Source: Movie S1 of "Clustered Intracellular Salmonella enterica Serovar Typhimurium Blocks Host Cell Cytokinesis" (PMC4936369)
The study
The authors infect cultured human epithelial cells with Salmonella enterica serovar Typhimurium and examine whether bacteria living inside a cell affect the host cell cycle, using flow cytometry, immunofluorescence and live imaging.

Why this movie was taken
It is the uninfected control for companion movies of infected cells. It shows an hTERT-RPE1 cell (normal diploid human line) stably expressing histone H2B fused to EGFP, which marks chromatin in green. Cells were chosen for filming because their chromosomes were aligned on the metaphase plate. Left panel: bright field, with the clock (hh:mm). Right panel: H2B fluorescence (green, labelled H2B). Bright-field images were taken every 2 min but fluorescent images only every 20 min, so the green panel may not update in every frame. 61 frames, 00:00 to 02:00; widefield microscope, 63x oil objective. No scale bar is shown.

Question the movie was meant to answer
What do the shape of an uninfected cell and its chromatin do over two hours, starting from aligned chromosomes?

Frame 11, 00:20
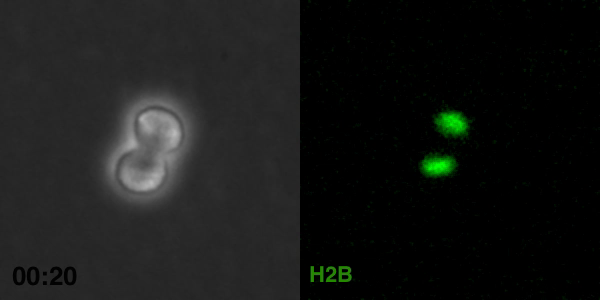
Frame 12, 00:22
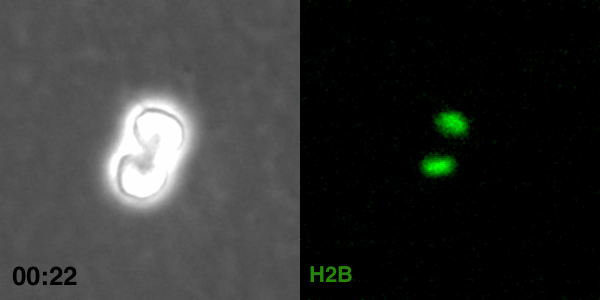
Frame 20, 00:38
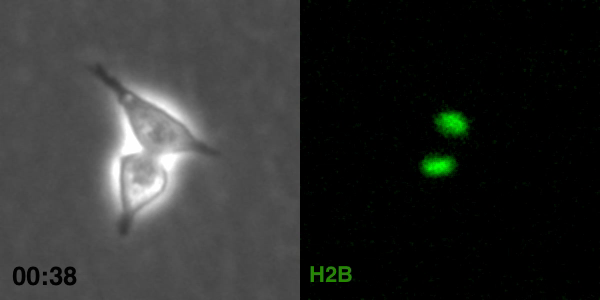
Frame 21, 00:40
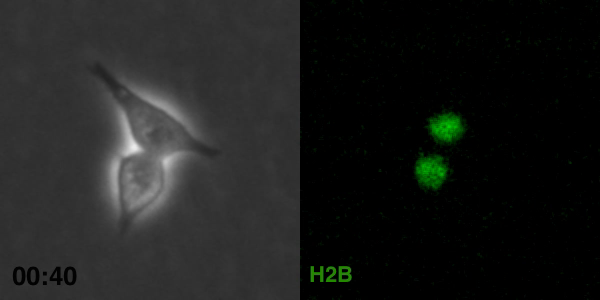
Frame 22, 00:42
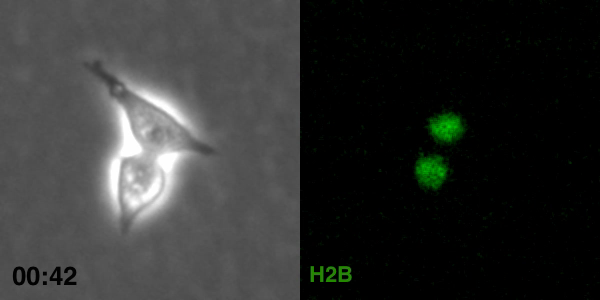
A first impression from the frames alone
The sister axis turns by roughly 80 degrees before the cells pull apart. Seen: the two chromatin masses at 00:20 lie along a steep axis across the old plate. By eye this axis turns little by 01:00, is near diagonal at 01:20, and lies almost at right angles to the division axis at 01:40 and 02:00. The notes track nuclear distance but not this turn. The daughters therefore do not separate along the spindle axis; they first slide past each other along their border. Inference: the lower daughter's arm and the upper daughter's front, on opposite flanks, could act as a torque couple. A chiral actomyosin bias is a more speculative alternative that one pair cannot test.

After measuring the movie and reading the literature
Sister cells slide sideways after one division
In the one uninfected human cell filmed, the two daughters moved in opposite directions across the division axis, so the line joining their nuclei swung about 81 degrees in 100 minutes although the daughter whose arms could be measured hardly turned.

What could not be tested comes first. There is one uninfected pair, no perturbation, and no marker of force or adhesion, so the cause of the turn is untested.

The observation itself holds, in 1 of 1 uninfected pairs. The line joining the daughter nuclei runs at 71, 71, 65, 45, -4 and -10 degrees from 00:20 to 02:00, an 81 degree clockwise turn with errors of about 3 degrees or less, or 71 degrees against the metaphase plate. Bright field rules out swapped identities. The timing needs correcting: most of the turn falls between 01:20 and 01:40, while the nuclei move from 37 to 65 pixels apart. The cells are still touching at 02:00, so the turn precedes detachment but is part of moving apart.

It is mainly a slide. Along the old axis the nuclei close from 45 to 18 pixels; across it they part from 0 to 122. The upper daughter's arms lie near -36 degrees at 00:34 and -17 at 01:32, a small turn in the opposite sense, which speaks against the pair spinning as a body. The protrusions on opposite flanks that the first reader described are real; that they act as a torque couple is not supported, though a minor turning moment is not excluded.

The likeliest account is off-axis respreading followed by crawling in opposite directions. The line between the upper daughter's front and the lower daughter's new left arm is already at -9 degrees at 01:18, when the nuclei are near 45. That pairing was chosen afterwards, and the line to the lower daughter's other arm, at 37 degrees, would have predicted wrongly. It is a description, not a rule.

The other movies give limited help. The infected cell that divides (S2) turns 48 degrees and ends at -32, close to the -34 degree line of fibres visible at metaphase; its sisters part along as well as across the old axis. The infected cell that fails to divide (S3) changes by 5 degrees. The S1-type slide appears in 0 of these 2. Two clockwise turns do not show handedness. In S1 the halo hides any early fibres.

Fig 3H prints this cell at 20-minute steps, so the turn is visible in the paper but no text read mentions it. The nearest paper opened, PMC7614879, already measures orientation change and respreading along old adhesions at mitotic exit; PMC9730121 reviews daughters migrating apart while linked. What remains is one described pair, of low interest.

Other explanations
Torque couple spinning the pair (about 12%). For: oppositely directed protrusions lie on opposite flanks. Against: the upper cell's arm line turns about 19 deg the other way; distance triples. Not excluded: protrusive forces could give a small turning moment as well as a slide; the lower cell's body axis was not measured and no force was measured.
Chiral actomyosin bias (under 5%). For: both dividing pairs, 2 of 2, turn clockwise on screen. Against: 2 of 2 is what chance gives half the time, and S2 ends along visible fibres. Not testable here.
Late spindle or furrow re-orientation (under 3%). Against: only 0.5 deg of turn between 00:20 and 00:40 in S1. It may contribute to the early turn in S2.
Attraction or push by the neighbour entering at right (under 3%). It appears at the frame edge only from about 01:10, after the right front began to spread; not tested further.
Artefact: identity swap, repeated fluorescence frames, drift, threshold (under 2%).; only true fluorescence updates used.

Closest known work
Nearest: PMC7614879 (opened by keyword). Daughters respread along retraction fibres into the mother's footprint; change of cell orientation and centroid displacement during mitotic exit is itself measured (its Fig S1C-E) and increased by Ras. Same: respreading geometry follows old adhesions; orientation may change after division. Different: in the passages read, shapes are followed to about 25 min after anaphase, and the line between sister nuclei over 100 min is not plotted. What is left as new is only one described S1 pair sliding about 81 deg.
PMC9730121 (opened by keyword): review; daughters migrate apart and respread under traction while still bridged. Different: tension and timing of abscission, not direction.
PMC6959978 (opened by keyword): telophase correction, mostly within 30 min of anaphase in mouse epidermis, junction dependent. Different: earlier, in tissue, relative to a basement membrane.
PMC7394549 (search abstract only): chiral flows in C. elegans divisions. PMC4910015, PMC7521479 (search abstracts only): adhesion memory orients the spindle, before anaphase.

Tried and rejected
Whole-pair outline axis: distorted by phase halos, not used. Optical-flow nuclear tracking: failed its check, up to 19 px off, used only for sense of turn. Background drift registration: failed mid-movie. First tip tracker missed most early tips and meets its limit at x=274; early arms were measured again. Fibre search before 00:28 in S1: uninformative. First S2 angles included a neighbouring nucleus, redone. My first draft said S2 lacks sideways movement: relative to its 00:20 axis S2 does gain 98 px across, but also 50 px along it (38 to 88), unlike S1. Tip-line prediction as a general rule: dropped, because the alternative pairing fails.

